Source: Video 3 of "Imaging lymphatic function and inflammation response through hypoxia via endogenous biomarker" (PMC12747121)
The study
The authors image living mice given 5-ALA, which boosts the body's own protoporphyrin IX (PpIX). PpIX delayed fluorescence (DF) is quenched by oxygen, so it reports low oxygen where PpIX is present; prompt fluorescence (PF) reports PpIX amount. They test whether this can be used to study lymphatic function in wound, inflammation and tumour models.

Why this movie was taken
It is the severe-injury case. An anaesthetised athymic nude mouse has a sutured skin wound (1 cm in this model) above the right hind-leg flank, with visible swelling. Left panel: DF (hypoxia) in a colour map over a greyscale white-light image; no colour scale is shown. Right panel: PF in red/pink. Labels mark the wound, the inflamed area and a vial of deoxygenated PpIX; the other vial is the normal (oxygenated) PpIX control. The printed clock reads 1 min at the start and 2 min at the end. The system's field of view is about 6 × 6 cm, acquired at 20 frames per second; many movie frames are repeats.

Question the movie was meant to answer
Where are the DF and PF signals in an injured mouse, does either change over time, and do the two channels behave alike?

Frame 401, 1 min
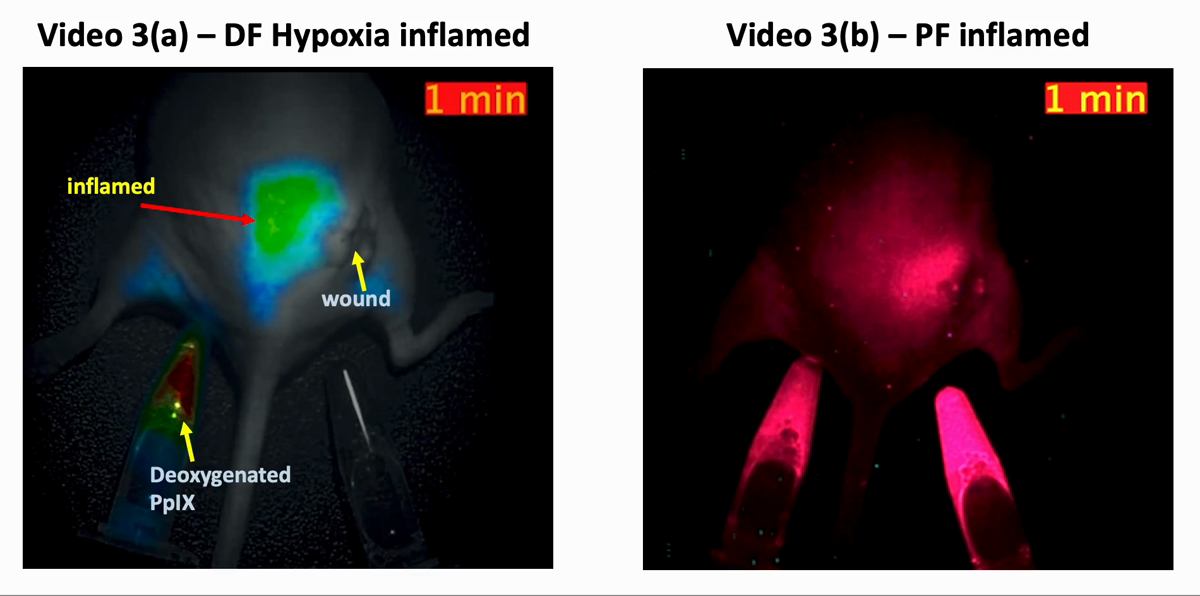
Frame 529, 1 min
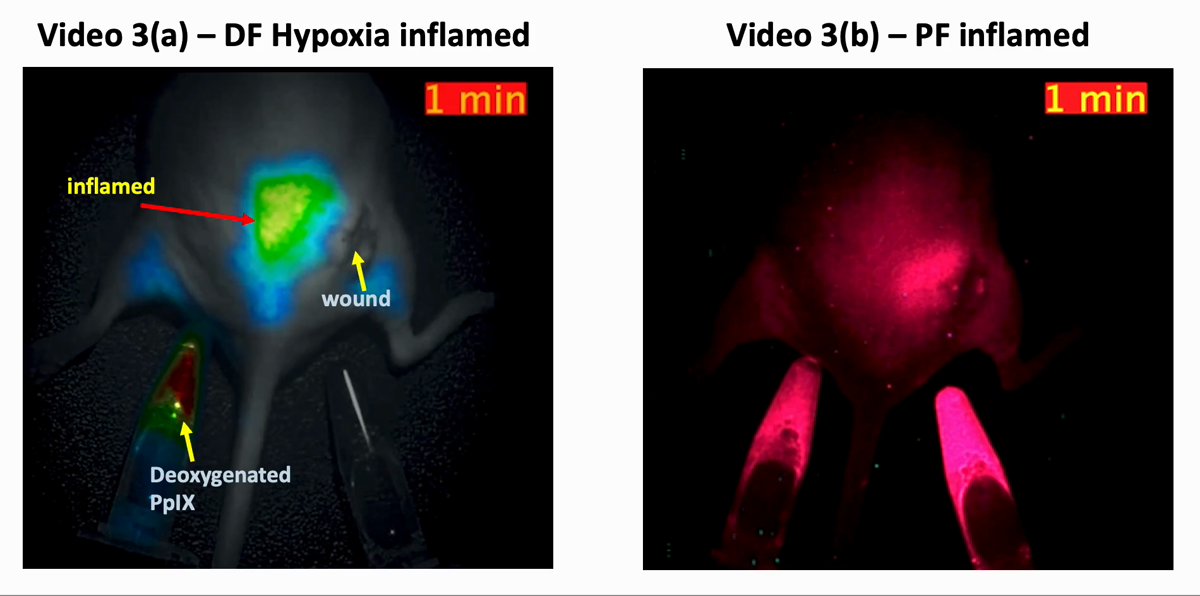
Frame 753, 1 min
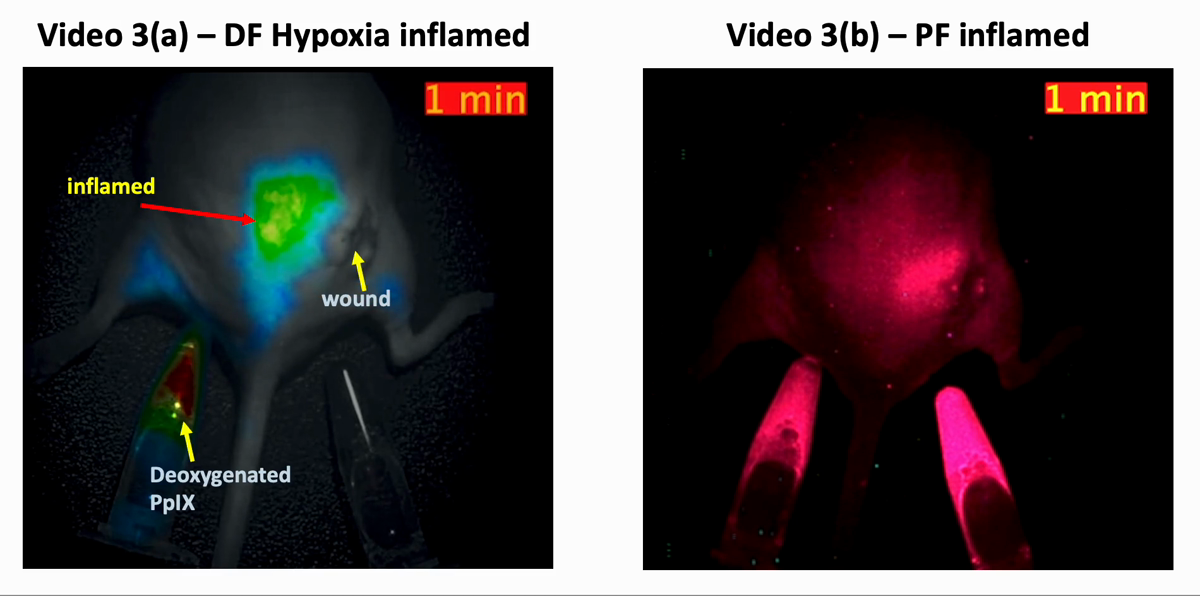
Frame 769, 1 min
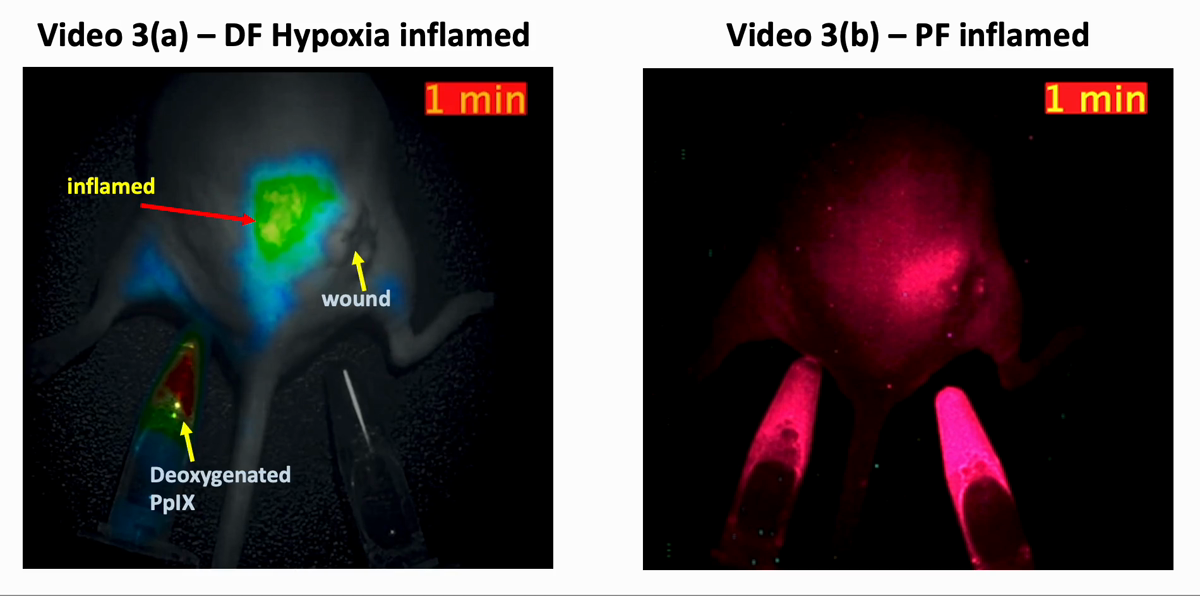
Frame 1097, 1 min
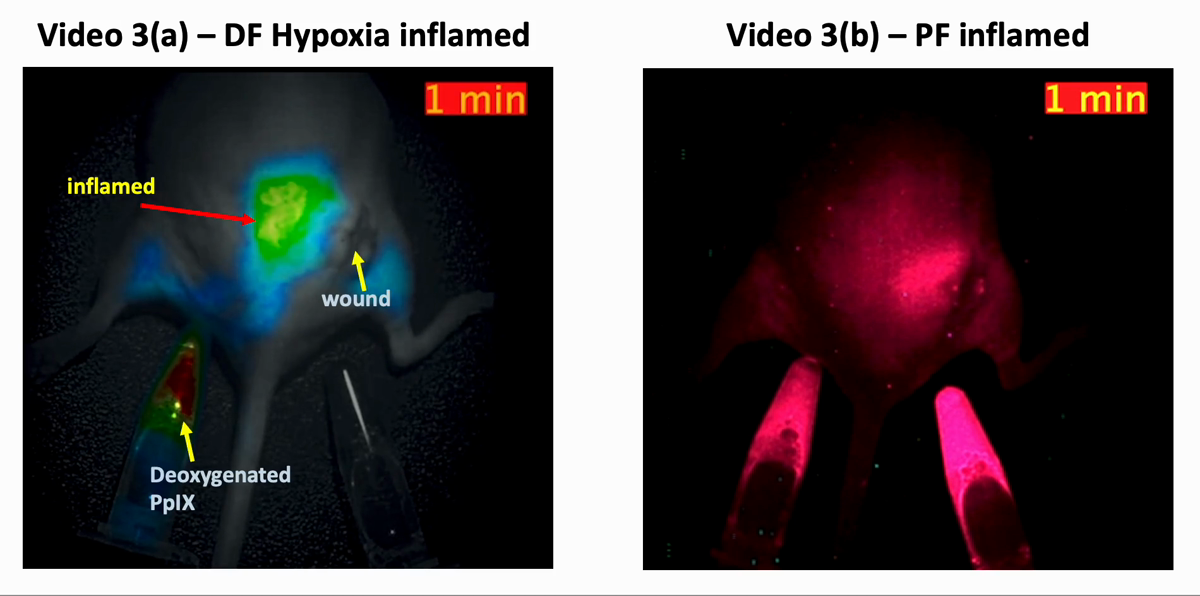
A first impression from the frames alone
The surroundings follow every second core cycle: possible 2:1 locking. Core lows alternate between two types. At the first, third and fifth lows (about frames 301-401, 1402-1502 and 2503-2603) the tailward extension is short and the bridge is faded or absent. At the second, fourth and sixth (about 902-1002, 1945-2003 and 3065-3104) the extension is long and the bridge is present. My notes called the core and periphery irregularly related, but this alternation holds through all six lows. One explanation is that neighbouring vascular beds with different natural rhythms are coupled. Another is that a single driver acts on the periphery at its basic frequency and on the core at twice that frequency. Undersampling would preserve a 2:1 ratio, so this clue may survive sparse imaging.

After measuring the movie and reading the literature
Wound core pulses nearly twice per surroundings cycle
In one recording of one injured mouse, the low-oxygen signal in the inflamed core rises and falls about twice for each slower cycle of the tissue between core and tail, but three slow cycles cannot tell locked rhythms from two separate ones.

The test that would decide this, phase behaviour in a long fast recording, cannot be run here. What can be said comes from one recording of one mouse.

The alternation is real. Video 3 is a slideshow of 45 distinct delayed-fluorescence images. The inflamed core dims six times to the same depth, and at 6 of 6 lows the coloured tissue toward the tail alternates between small and large (2831, 5129, 2513, 5792, 1452, 5495 pixels). The bridge follows, weakly at the second low. Left leg, upper rim and prompt fluorescence do not follow. The deoxygenated vial's blue zone follows weakly (r 0.44) with a far smaller swing, so display drift is an unlikely main cause.

Whether the rhythms are locked is undecided. Core and surroundings have periods of 7.36 and about 14.2 images, a ratio of 1.93 for the extension area, 1.89 for the bridge and 1.96 for the lower extension. An exact doubling fits slightly worse. Unlocked rhythms in this range alternate six times running 43% of the time. Two results cut against the unlocked reading: the area's phase consistency exceeds surrogates (P about 0.01), and a locked pair with moderate phase noise gives a ratio this low in 6-20% of simulations. The bridge and lower extension, however, do not exceed surrogates.

Other movies do not settle it. The Video 4_2 1 h panel is the same sequence looped, in matching order; in its few extra images a seventh core low meets the smallest extension, as both readings predict. Of two independent recordings tested, the 3 h panel (weak test) and Video 1, neither shows the pair. Video 5 was not tested for rhythms and Video 4 was not opened.

The paper plots the core alone, seven pulses in 60 s (Fig 7(d)), says nodes pulsate out of step, and gives node rates only as box plots (Fig S6; Fig 8). Matching Fig 7(d) to the movie implies about 1.2 s per image, so 0.11 and 0.06 Hz; this is inferred. The slow rate is below the paper's 1 h node rates, and at this spacing breathing could alias. Aliasing does not in general preserve a 2:1 ratio, contrary to the first reader.

My reading: two regional rhythms near 2:1 without locking (about 50%), aliasing (22%), coupling (20%). Oxygen, vascular or lymphatic origin is untested. Similar skin rhythms are known in mice (PMC6336806). The full 20 fps recording would show whether the phase slips or stays fixed.

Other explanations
1. True 2:1 coupling or one driver, about 20%. For: 6 of 6 lows; area phase consistency P about 0.01; lower-extension ratio includes 2; a seventh core low in the looped copy meets the smallest extension (363 px), though unlocked rhythms near 2 predict that too. Against: ratios below 2, poorer fit at exact 2, bridge and lower extension not significant, three cycles.
2. Aliasing of breathing or another fast rhythm, about 22%. For: images inferred about 1.2 s apart while breathing is about 50-80 per min in the paper; very pure core sinusoid; PF carries a 3.98-image rhythm in the body, not the vial; the bridge at about 3.5 per min (inferred) is below the paper's 1 h node range of about 8-20 per min in Fig S6. Against: 3.98, 7.36 and 14.2 are not one harmonic series; Fig 2(a) shows slow DF cycles in a densely plotted trace from another mouse. Sparse sampling does not in general preserve 2:1, because fundamental and harmonic fold separately; the first reader's reassurance is unsafe.
3. Colour threshold, gain or lamp drift, about 5%. For: vial blue zone r 0.44. Against: left leg and rim do not follow; vial change is much smaller.
4. Looped playback: excluded for Video 3.
Remaining 3%: other.

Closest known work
Nearest opened: PMC12747121 (source). Same mouse and core rhythm, and the statement that nodes are out of step; left as new is the slower rhythm of the tailward tissue and its near-2 ratio in this one recording.
PMC6336806 (opened at passages): mouse flank skin, laser Doppler myogenic rhythm 0.09-0.10 Hz and neurogenic 0.03-0.04 Hz. Same: skin rhythms near the core's inferred rate. Differs: uninjured, perfusion and NAD(P)H at adjacent probe sites, no regional 2:1 relation in the passages read.
Abstracts only: PMC11023696 (mouse brain vasomotion entrained by visual stimulation at the stimulus frequency); PMC4647875 (tumour deoxyhaemoglobin fluctuations split into systemic and local parts); PMC9549807 and PMC11774257 (DF method). Searches for period doubling and 2:1 flowmotion found no direct match, which is a limited search.

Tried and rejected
Video 4_2 as a repeat: the 1 h panel is 50 distinct images in a 112-frame loop in Video 3's order (Spearman at best shift: area 0.90, bridge 0.86, right leg 0.80, core only 0.75 v 0.68 elsewhere, left leg 0.34), so its 112/56-frame peaks are loop-made. Its 3 h panel loops at about 218 frames (98 images); no core or extension peak above R2 0.10. Its PF panel loops too.
Video 1: slow shared peaks, no 2:1 pair. Video 5: distant near-repeats in the 1, 3, 9 h panels (nearest 1.3-1.5 against median 8-13) indicate looping; rhythms not tested.
Core subharmonic: 0.0019 against half-amplitude 0.086. Looping of Video 3: rejected.
My first reading that the ratio excludes 2 was too strong: a check shows a locked pair with phase noise can give it.

